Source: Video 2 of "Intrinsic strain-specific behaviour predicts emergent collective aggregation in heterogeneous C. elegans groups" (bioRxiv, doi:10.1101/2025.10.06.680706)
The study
The authors film groups of adult C. elegans on a small bacterial food patch, either all of one strain or a mix of two strains, and measure how individuals move and where they are relative to each other.

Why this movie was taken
It is a sample single-strain trial, a reference for the mixed groups. About 40 Day-1 adult npr-1 worms (a strain differing from the laboratory strain N2 essentially in one gene) move freely on a round E. coli OP50 patch about 10 mm across. A green fluorescent marker labels pharyngeal muscle, so each small bright mark (blue-green in this file) is the head region of one worm; the rest of the body, about 1 mm long in total, is unlabelled. Single panel, colour camera, recorded at 10 fps at about 19 °C. The label reads "Speed 10x, npr-1". No clock or scale bar is visible in the two frames seen; which part of the recording is shown is not stated.

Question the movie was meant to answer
How do npr-1 worms move and position themselves relative to one another on food over time, when all group members are of the same strain?

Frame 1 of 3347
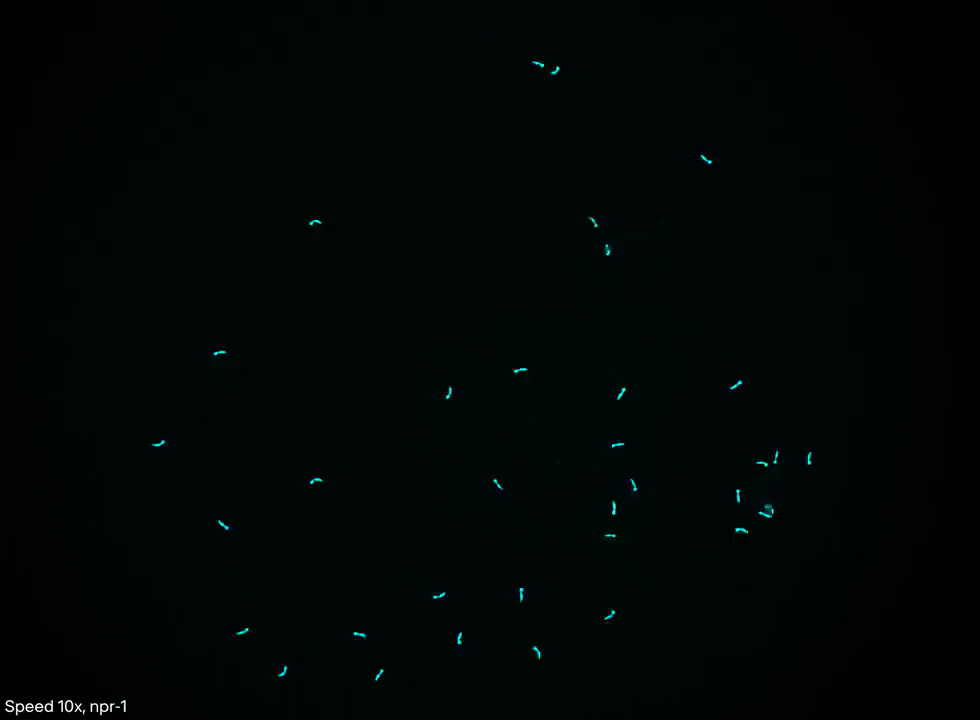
Each mark is the pharynx of one adult *C. elegans*, the muscular pump that draws in OP50 bacteria, while the unlabelled body behind it crawls by undulation. NPR-1 is a neuropeptide receptor that, in N2, dampens a sensory circuit centred on the RMG hub neurons. From other work, animals with little or no NPR-1 function respond strongly to oxygen: URX sensory neurons, acting through RMG, keep them aroused in air-level oxygen (PMC4440410). They keep moving fast on food, collect at the thick, oxygen-poor patch border and clump. Oxygen and contact are the candidate cues; npr-1 worms that make no ascaroside pheromones still aggregate to a similar level (PMC6522220). The movie asks how such animals space themselves when every neighbour has the same bias.

The group is now dispersed, with no tight aggregate: roughly 35 heads are resolved, most standing apart and pointing in varied directions. The spacing is uneven, though. About seven heads share a neighbourhood roughly one body length across near one flank, a looser string lies inward of it, and the opposite upper part of the field is nearly empty. Because bodies reach about 1 mm behind these heads, some neighbours may already be touching. This could be an early stage of gathering, a lull between clumps or chance; one frame cannot separate these, nor show speed. The patch edge is invisible, so border preference remains untested.

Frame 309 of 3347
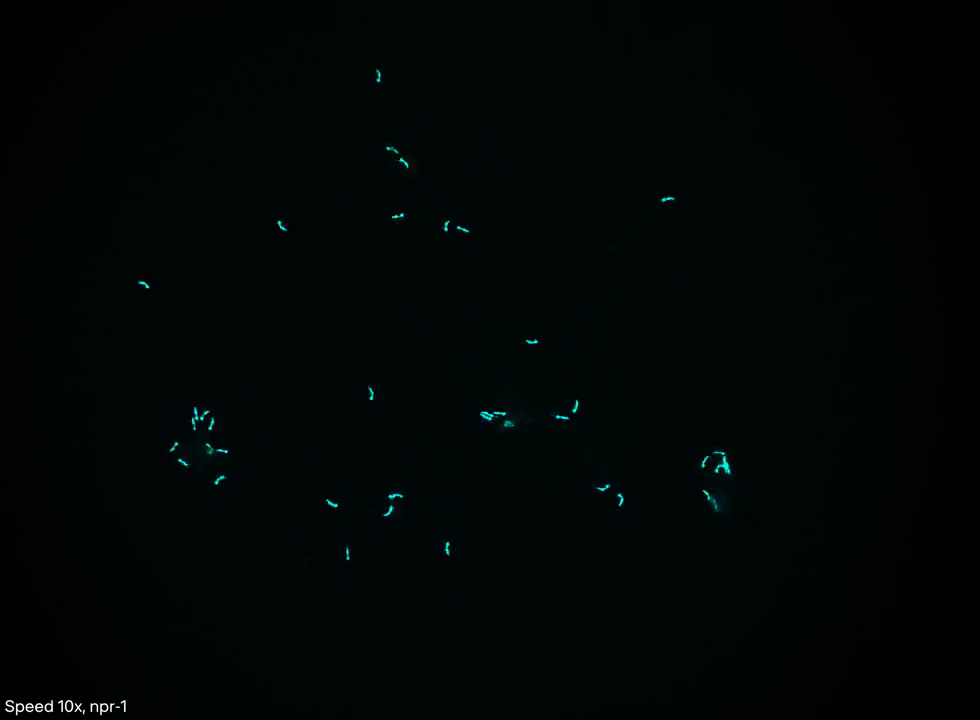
The npr-1 group is condensing into small clumps while its remaining members keep roaming. The loose flank gathering of the first frame never dispersed. It tightened, briefly stretched and tightened again, so chance now looks an unlikely explanation. On the opposite flank a few animals collected, strung out and grew into an open group of about ten heads. A central knot formed, loosened and re-formed with several heads side by side, whereas another small knot between the centre and the second flank dissolved. Blurred pharynges in the clumps suggest worms piling over one another.

Meanwhile single worms kept changing places, and several crossed the formerly sparse upper area. This fits fast-moving animals that are slowed or turned back among neighbours, so clumps gain and lose members by collision and escape. In other recordings npr-1 worms slow down and reverse more as neighbour density rises, and they aggregate similarly without ascaroside pheromones (PMC6522220). Touch, or a mild fall in oxygen around packed bodies, could therefore be the cue, but neither is measured here. The central knot shows that clumping need not depend on the patch border.

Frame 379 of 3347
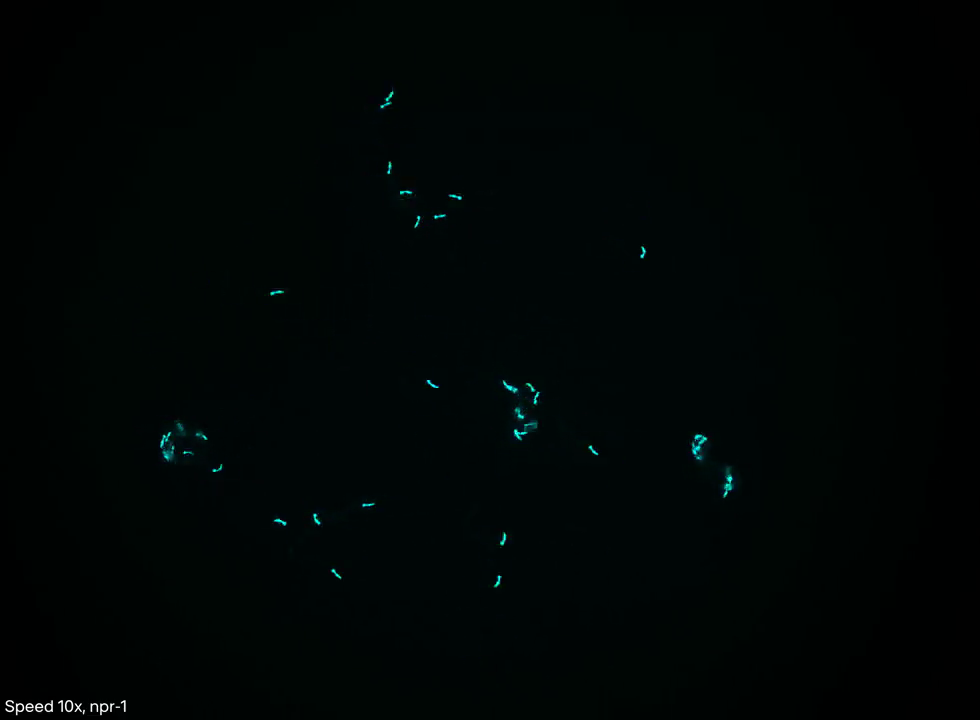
The npr-1 clumps now behave as persistent sites with shifting arrangements. The central knot loosened until its heads were spread over roughly a body length, then drew about eight heads back together nearly where it had been. The ten-head flank group strung out and then packed into a tight ring with blurred, probably overlapping pharynges. On the other flank, the clump compacted briefly and then separated into two dense foci that stayed close neighbours.

Recovery in place suggests something local retains worms. Trailing bodies may stay in contact while heads probe outward, or worms may reverse at the clump edge, as has been described for npr-1 worms (PMC6522220). Touch, a local food difference or a mild local fall in oxygen could be the trigger; calculations in that study make deep oxygen depletion inside a clump unlikely. Only heads are labelled, so these cannot be separated.

Toward the top, about seven roamers stay loosely associated. Pairs run side by side and part without building a knot, so meeting a neighbour is not always enough to stop a worm. Clumps probably hold better once several bodies are present.

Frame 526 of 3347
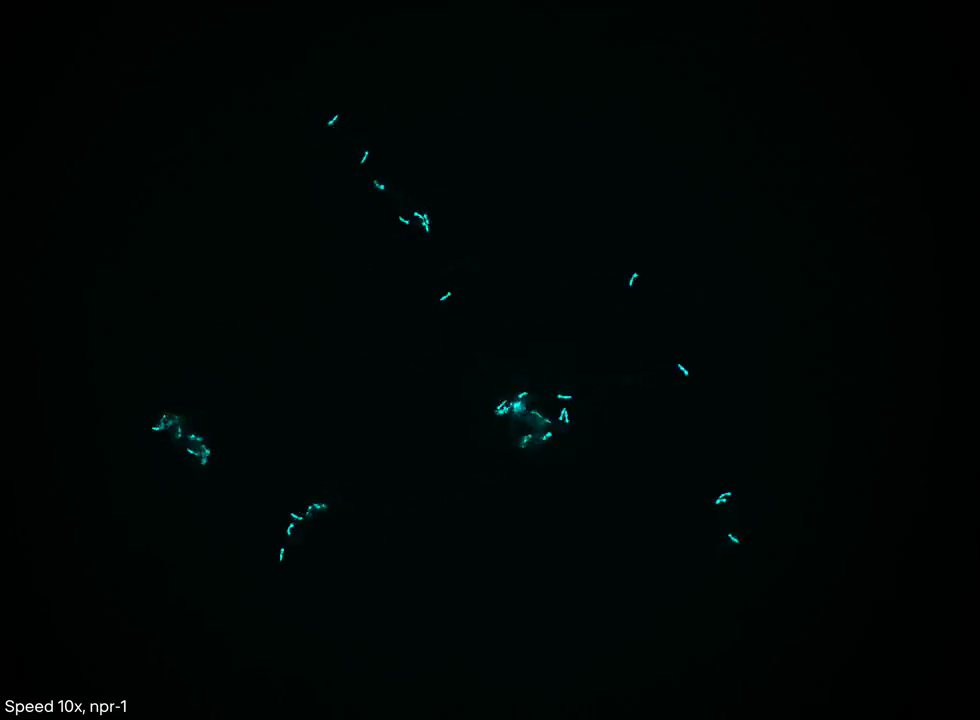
The npr-1 group is redistributing among its clumps: the central one gains worms while one flank clump falls apart. That flank's two dense foci opened into separate heads, which left until two or three remained, so persistence at a site is not guaranteed. Meanwhile the central clump split into two neighbouring foci, opened into a ring and closed again with about a dozen heads, several blurred as if worms were stacked. Single heads crossed the space between these clumps, so some leavers probably joined the centre, though individuals cannot be followed through the pile.

This fits a balance of arrival and escape: more bodies probably mean more contact, and perhaps slightly less oxygen, so a growing clump retains worms better and a shrinking one loses its hold. Neither cue is measured, and chance exits could start the collapse.

The opposite flank clump stretched but held. About two body lengths from it, a small group of four or five heads kept its place while repeatedly bunching and stringing out, so a few worms can already hold a site. Toward the top, roamers also built a small knot of about four heads, weakening my earlier view that they only met and parted.

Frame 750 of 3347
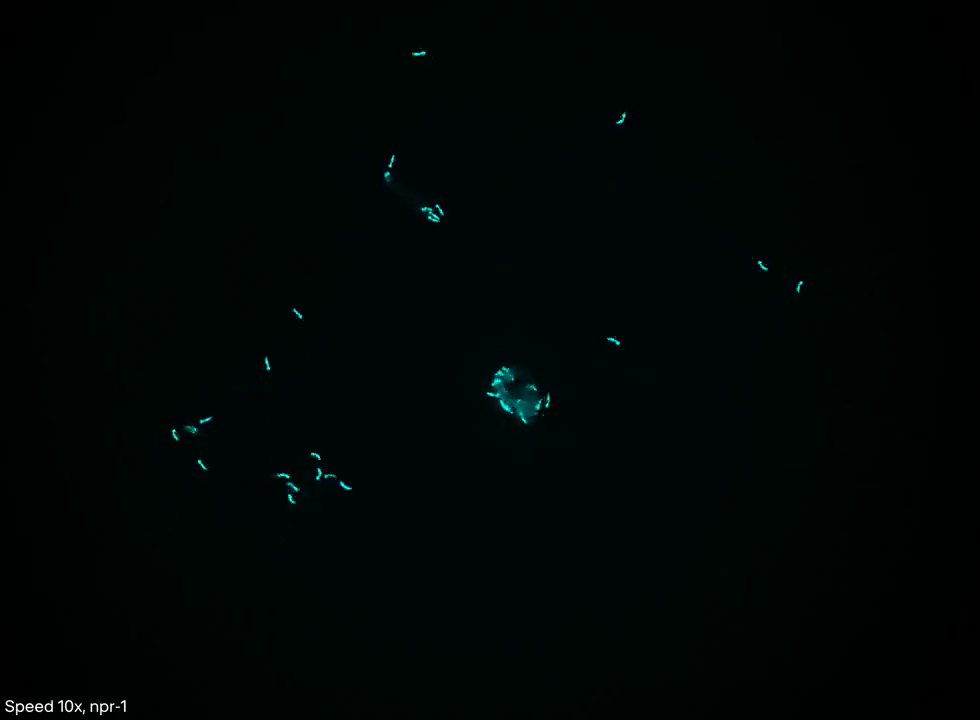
The npr-1 worms are concentrating into one stable central clump while the flank clump that had held now breaks up. Near the start, two roamers approached the centre and then could no longer be told apart from the pile, so they probably joined. The clump packed until few heads were separable, lengthened, then opened into a ring of about a dozen or more pharynges around a darker middle. Worms therefore keep rearranging inside it without leaving in large numbers.

The flank clump opened, briefly tightened and shed heads until about four remained. Its smaller neighbour went from string to knot to a loose group of about seven, perhaps taking in some leavers.

Central persistence fits retention by contact and low oxygen, still unmeasured. But the small upper knot repeatedly strung out and regathered, ending with about four heads side by side, so my size rule is too simple. Faint haze between that knot and two nearby heads may be light scattered by bodies lying between them.

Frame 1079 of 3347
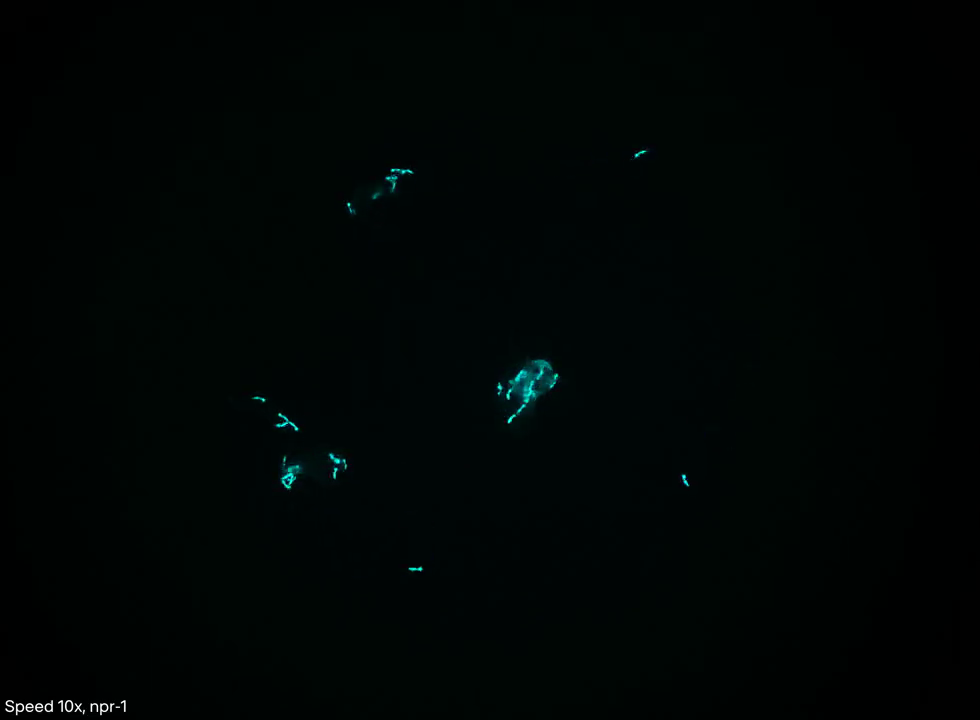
The npr-1 worms now gather at three sites, with fewer roaming alone: well-isolated heads fell from about seven to three. The central clump stretched, loosened until many heads separated, then packed again, and now a line of pharynges projects from one side. No mass exit followed the loosening, so a spread of heads need not mean a clump is failing.

The old flank remnant emptied while its neighbour grew to about ten loosely spaced heads, condensed into a knot and reopened into two foci. This strengthens the idea that it recruited leavers, though identities remain unknown. The upper group also gained members, scattered, packed into a band and is stretching again.

Faint haze links the separated flank foci, which are about half a body length apart. Probably unlabelled bodies still touch there while heads feed or probe from either end. Contact and shared low oxygen could then hold a group through each opening, but scattered light only hints at those bodies, and oxygen is unmeasured.

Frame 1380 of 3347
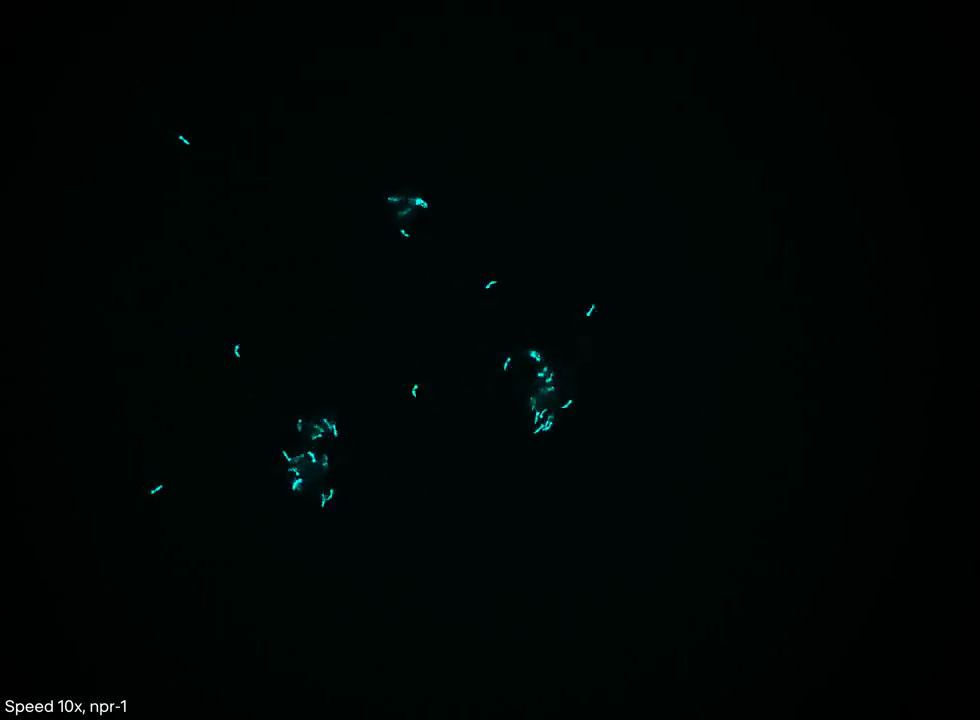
The npr-1 worms are shifting back toward exchange: the central clump loosens and sheds members while the flank pair fuses into one clump. The flank foci drew together, opened into an arc of heads beside a knot, then closed into a compact ring with blurred, probably stacked pharynges. That ring has now loosened to over a dozen heads within about a body length. Fusion fits my guess that unlabelled bodies already joined the foci, but nearby stragglers also moved in.

The central clump split into two foci and stretched, and several heads then streamed out of one end. About a dozen remain in a thin line, so it is less stable than I suggested. Well-isolated heads rose from three to about six, reversing the last trend. Some crossed between the clumps, so transfer is plausible but untraced.

The upper group repeatedly spread and regathered with about four to six heads. Its persistence suggests that even small groups retain worms, perhaps through contact more than oxygen depletion, which few bodies should produce weakly.

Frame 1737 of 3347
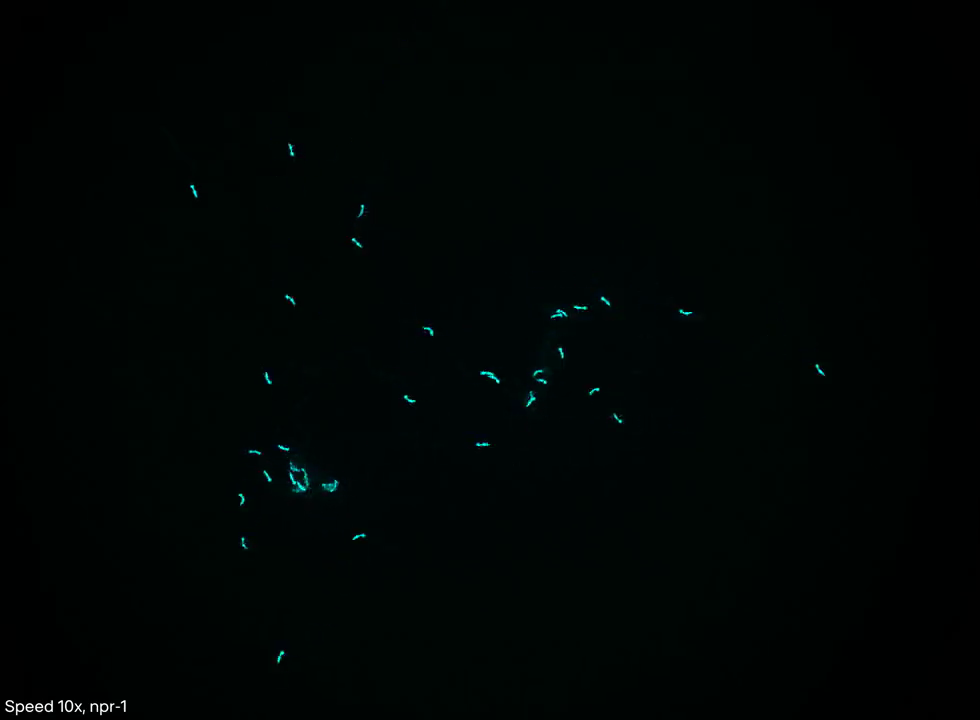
The npr-1 group is shifting from clumping to widespread roaming as all three gathering sites lose members. For the first half of the interval the central clump closed into a ring and packed again, with stacked, blurred pharynges. It then opened, shed heads, split into two foci and unravelled into strings and pairs. The flank clump stayed packed longer, then shrank to a small knot with heads scattered around it. The upper group, repeatedly re-formed until now, is down to about two nearby heads. Isolated heads rose from about six to nearly twenty, some in previously empty outlying areas.

Exits probably feed on themselves: each departure reduces contact and lets oxygen recover, prompting arousal and faster crawling in those left. The staggered losses suit local failure better than one sudden disturbance, but a slow plate-wide change in oxygen or food remains possible. Leavers spread between the sites without rebuilding a clump, so collisions alone do not guarantee retention. My suggestion that contact durably holds even small groups now looks too strong.

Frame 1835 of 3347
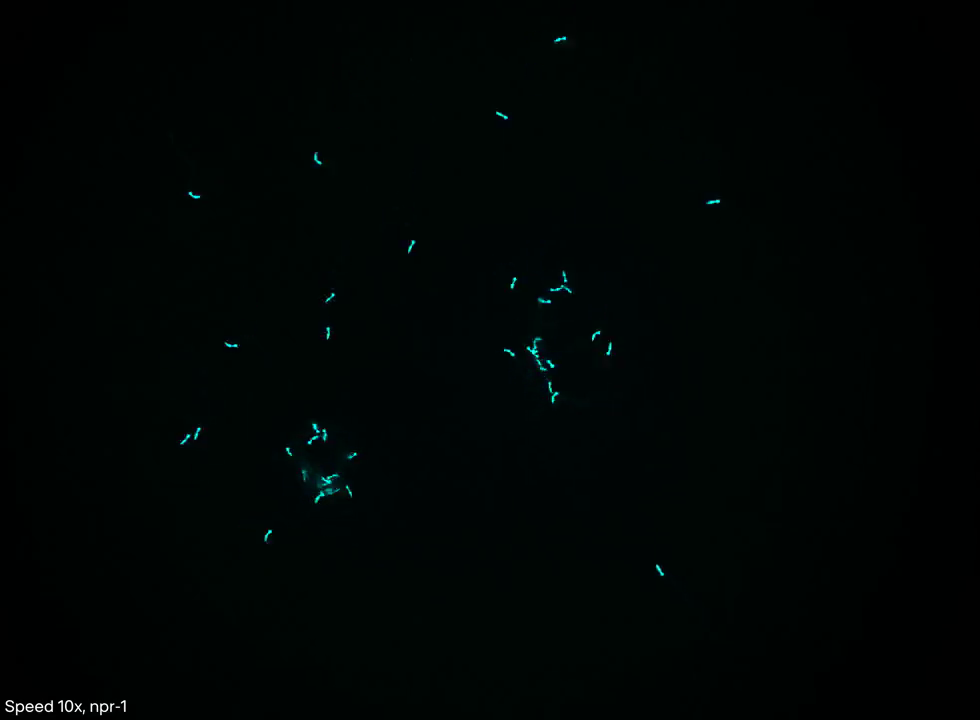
The npr-1 worms are gathering again at the two main sites, so the dispersal has partly reversed. In the centre, the strings drew into an arc, then two foci joined by faint haze, then one pile with blurred, probably stacked pharynges. It has since stretched and opened into smaller groups. The flank knot recovered to about a dozen heads, cycling between ring and knot. Isolated heads fell from nearly twenty to about a dozen, while the upper group has not re-formed.

My idea of self-feeding exits was too strong: the loss stopped short of collapse, and reassembly needed no obvious outside change. The remnants probably acted as seeds, their bodies still in contact where the haze bridges the foci, catching returning roamers. Contact could act at once, with local oxygen depletion following as bodies packed.

One isolated head stayed almost in place, only turning, while others roamed. That worm is probably feeding locally or is less mobile, so individuals of this one strain can behave differently.

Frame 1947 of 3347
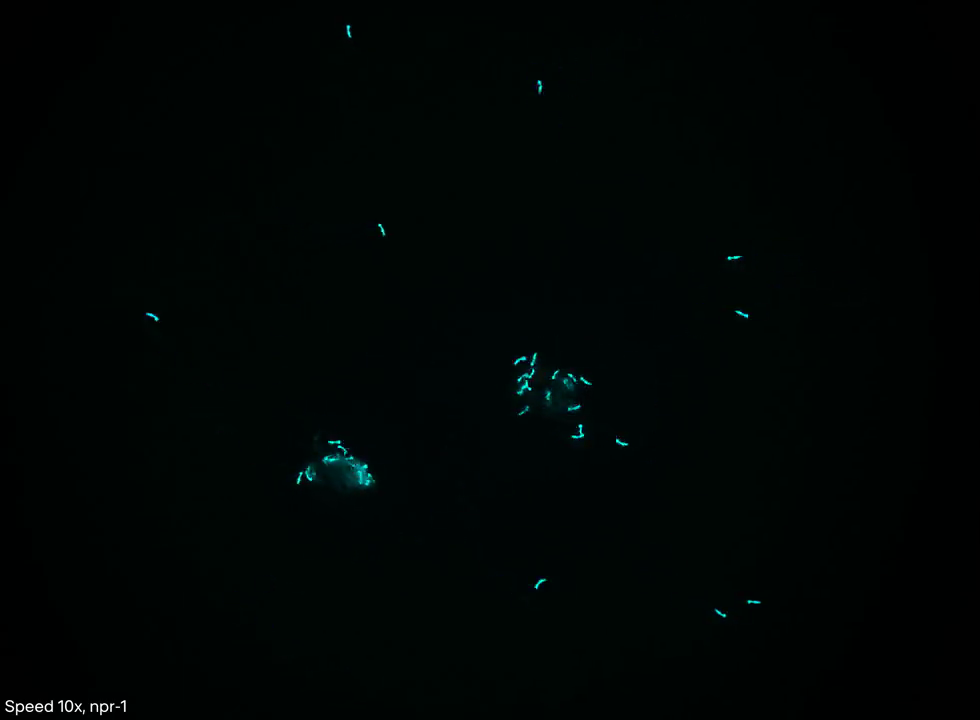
The npr-1 worms are consolidating reassembly at two sites. The central strings packed into one clump, opened as heads spread out on one side, then regathered about 14 heads in a loose ring centred perhaps half a body length from before. The flank clump packed, opened into a ring with stragglers, then closed into a compact mound where blurred pharynges and haze suggest stacked worms. Both were loose at about the same time, with two heads crossing between them. One such coincidence may be chance, but it keeps a shared disturbance possible.

Isolated heads fell only slightly, from about a dozen to nine or ten, so the clumps regained cohesion largely from worms already nearby. This supports remnants acting as seeds, probably through contact between unlabelled bodies.

The worm that had stayed in place began to crawl and moved inward by about two body lengths, so its low mobility was a passing state, probably dwelling on food. A different worm arrived near the top and then stayed almost in place, only turning. Two outlying heads elsewhere came near each other and shifted outward, apparently together, without recruiting others, so proximity alone still does not build a clump.

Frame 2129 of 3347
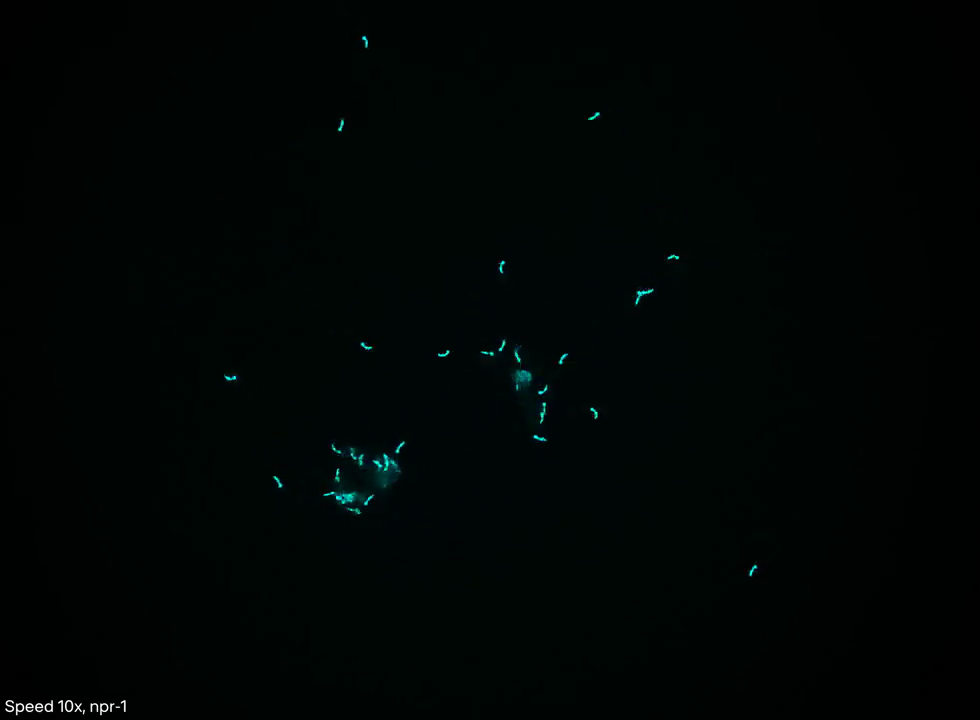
The npr-1 worms are diverging between sites: the central clump loses its hold while the flank clump keeps its members, so the consolidation I described was temporary in the centre. The central ring stretched into a line of foci, split into a knot and a nearby group of about five heads, and shrank to a short column. A partial ring then gathered, but it has reopened into strings around one blurred pharynx, probably a worm lying among others' bodies. Isolated heads rose from about ten to roughly sixteen, then settled near a dozen.

The flank clump opened into a wide ring, packed and opened again, keeping roughly fourteen heads. Its hazy interior probably holds overlapping bodies, so the heads can spread while contact persists. These different outcomes weaken a shared disturbance and favour local retention, though whether by contact or oxygen remains unmeasured.

Four roamers briefly drew near one another toward one side, then separated without forming a knot. The near-stationary upper head has still barely moved, so its low mobility is lasting.

